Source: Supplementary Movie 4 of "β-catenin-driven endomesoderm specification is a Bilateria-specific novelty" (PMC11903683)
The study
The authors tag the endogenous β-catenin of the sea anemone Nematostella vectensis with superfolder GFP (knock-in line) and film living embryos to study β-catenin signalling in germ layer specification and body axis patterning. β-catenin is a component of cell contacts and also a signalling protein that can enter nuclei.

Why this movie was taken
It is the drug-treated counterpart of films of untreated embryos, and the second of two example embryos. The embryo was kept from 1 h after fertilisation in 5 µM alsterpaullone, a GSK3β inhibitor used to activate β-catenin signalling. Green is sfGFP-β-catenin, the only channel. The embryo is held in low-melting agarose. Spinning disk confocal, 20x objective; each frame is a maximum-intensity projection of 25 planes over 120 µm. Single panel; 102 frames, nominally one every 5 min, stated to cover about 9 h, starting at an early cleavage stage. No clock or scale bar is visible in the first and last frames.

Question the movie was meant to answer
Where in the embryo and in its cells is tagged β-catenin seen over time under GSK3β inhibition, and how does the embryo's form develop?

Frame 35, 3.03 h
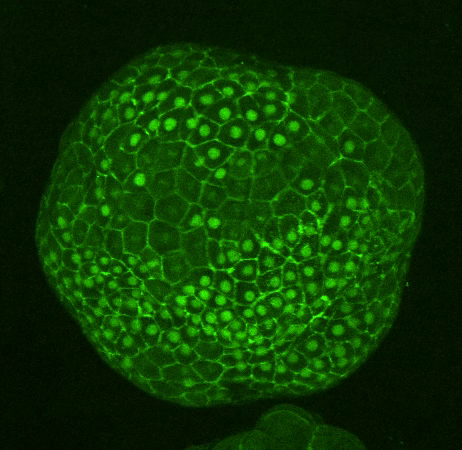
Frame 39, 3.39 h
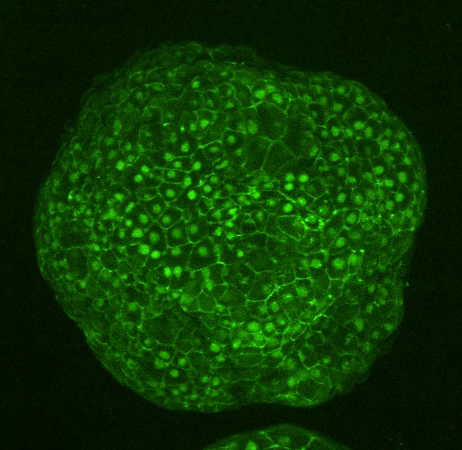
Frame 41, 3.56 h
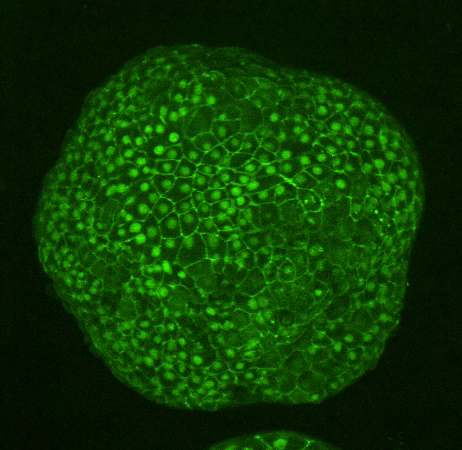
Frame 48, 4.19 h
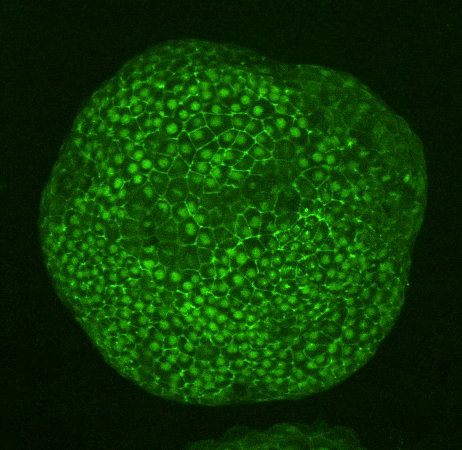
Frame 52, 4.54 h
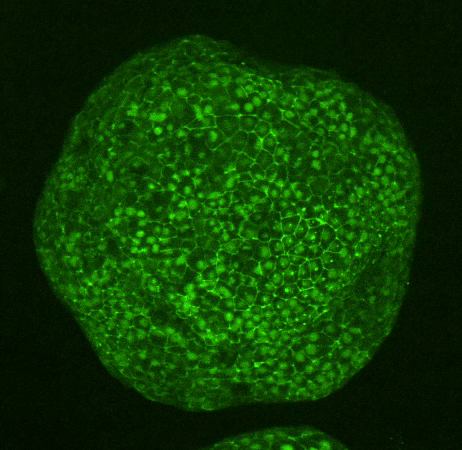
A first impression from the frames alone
From about 3.4 to 4.2 h nuclear β-catenin seems to weaken within one interphase as contacts sharpen. Seen: central daughters hold bright nuclei at 3.39 h. By 3.83–4.19 h many of the cells with the sharpest contacts have broad, dim nuclei, while cells to the left and below have bright nuclei and weaker contacts. In earlier rounds (2.05 and 2.76 h) nuclei were fullest late in interphase. The notes attribute the lower contrast to overlap or dilution, but these cells are large and well separated, so overlap explains it poorly. Inference: a timed shift of β-catenin from nucleus to junctions may operate even with GSK3β inhibited. According to the notes, untreated embryos lose nuclear signal from the visible face at about this time. Alternatives are prophase onset, nuclear swelling, or nuclei moving deeper.

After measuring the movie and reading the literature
Some nuclei dim after division; no shift shown
In this drug-treated sea anemone embryo about a third of 66 tracked cells show nuclei that become dimmer within 25 minutes, some of them newly divided cells whose borders are being rebuilt, but the cells that dimmed were not the ones whose borders brightened, so a move of β-catenin from nucleus to border is not shown.

What cannot be tested comes first: with one channel and a projection there is no true nuclear content, no depth and no nuclear marker, and I have no clean border measure in the other movies.

The reader saw nuclei dim as borders sharpened between 3.4 and 4.2 h and proposed that β-catenin shifts from nucleus to junction even with GSK3β blocked. Dimming is real in a minority. Of 66 nuclei followed through frames 41-46, 22 lost more than 15 grey levels. In the centre it was 11 of 37, and in the smaller cells left and below, offered as the contrast group, 9 of 23. It is therefore not a property of large cells with sharp borders.

The clearest case is a cluster of newly divided cells right of the centre. Their nuclei are small and bright at frame 40 and broad and dim by 43. In 11 of them core brightness fell from 202 to 155 and then stayed level. The left-centre polygons, with equally crisp borders, were dim from the start and did not change.

Size explains part of this. Contrast multiplied by radius cubed is 0.91 of its starting value in the cluster and 1.14 over the centre. But a fixed-aperture sum gives 0.79 in the cluster, neighbour spacing hardly changes, and nuclei that did not dim widened nearly as much. Swelling and re-flattening are thus my preferred account, not a shown cause, and a true loss in a few cells stays open.

Borders do brighten during the same three frames, from 123 to 141, then decline. The previous round has the same rise and fall, and cyclic rebuilding of contacts is established in this animal (PMC9012326). Cell by cell, border gain and nuclear loss are unrelated (rho 0.08, n=66), which is the main evidence against a shift, within the limits of 5-minute sampling.

In the other movies nuclear signal falls within interphase in three of three, mildly in the treated one (0.94) and more in the untreated ones (0.79 and 0.82). Whether their borders gain could not be judged: the measure mixes in neighbouring nuclei and is near saturation in Movie 2.

The round as a whole is also dimmer than the one before (153-157 against 202-209). The source paper reports that the strong nuclear signal is maternal and fades in untreated embryos while contacts persist, and that in treated embryos it keeps returning.

Verdict: dimming partly confirmed, shift not supported, low interest.

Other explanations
1. Timed nucleus-to-junction shift (the reader's): about 10%. For: in the right-centre group borders rise in the same frames as nuclei fall, and centre-right border change is +5.1 (p=0.11). Against: no per-cell anti-correlation (n=66); border level falls after 43 while nuclei stay level; nuclei left and below dim as often. The test has limited power at 5-min sampling.
2. Nuclei moving deeper or losing overlap with neighbours: about 12%. Could explain the 0.79 aperture sum. Not testable without z.
3. True early loss by degradation or export in some cells: about 11%. For: 0.79 and 0.76 aperture sums; Movie 3 0.94. Against: centre median 1.01.
4. Prophase or envelope breakdown: about 1% for the fall at 40-43; breakdown follows at 47-50. Some of the 22 single-cell falls at 45-46 may be early breakdown.
5. Bleaching, focus, display scaling: about 1%.

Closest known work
Nearest: PMC11903683 (source, opened). Same line and stage; reports loss of nuclear signal with contacts kept, in untreated embryos. Left over: a small, brief dimming within one interphase in treated embryos, of unproven cause.
PMC9012326 (review, opened): summarises Ragkousi et al. 2017 (original not opened), Par3 and Par6 leaving contacts and apical cortex at each Nematostella division and returning in interphase. Same: cyclic rebuilding of contacts. Differs: not β-catenin, no nuclear signal.
PMC6067901 (opened): dominant-negative Par-3 moves β-catenin from junctions to nuclei in Nematostella. Same: junction-nucleus exchange. Differs: perturbation, opposite direction, not timed in a cycle.
PMC10482005 (abstract only): junction-to-nucleus redirection in chick; opposite direction.

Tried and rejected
- First tracker took some contact vertices as nuclei (overlay); its round C group figures were dropped and redone.
- Seeding on nuclei bright at 41 exaggerates the fall (contrast 0.69, n=7; core 0.81, n=18) and seeding on dim ones gives a rise (1.04, aperture sum 1.18, n=17); bright at 46 gives 1.04 (n=13), dim at 46 gives 0.63 (n=5). Mid-window seeds used.
- My first draft said untreated borders do not brighten; withdrawn, because that rim measure mixes in neighbouring nuclei and nears saturation in Movie 2.
- The same control does detect nuclear loss: untreated aperture sums 0.79 and 0.82.
- 'Earlier rounds are fullest late': previous-round core peaks at 31-32 (206-209) and is 187 at 34, though 34 is close to first breakdown; aperture sum peaks at 33, so the reader is partly right.

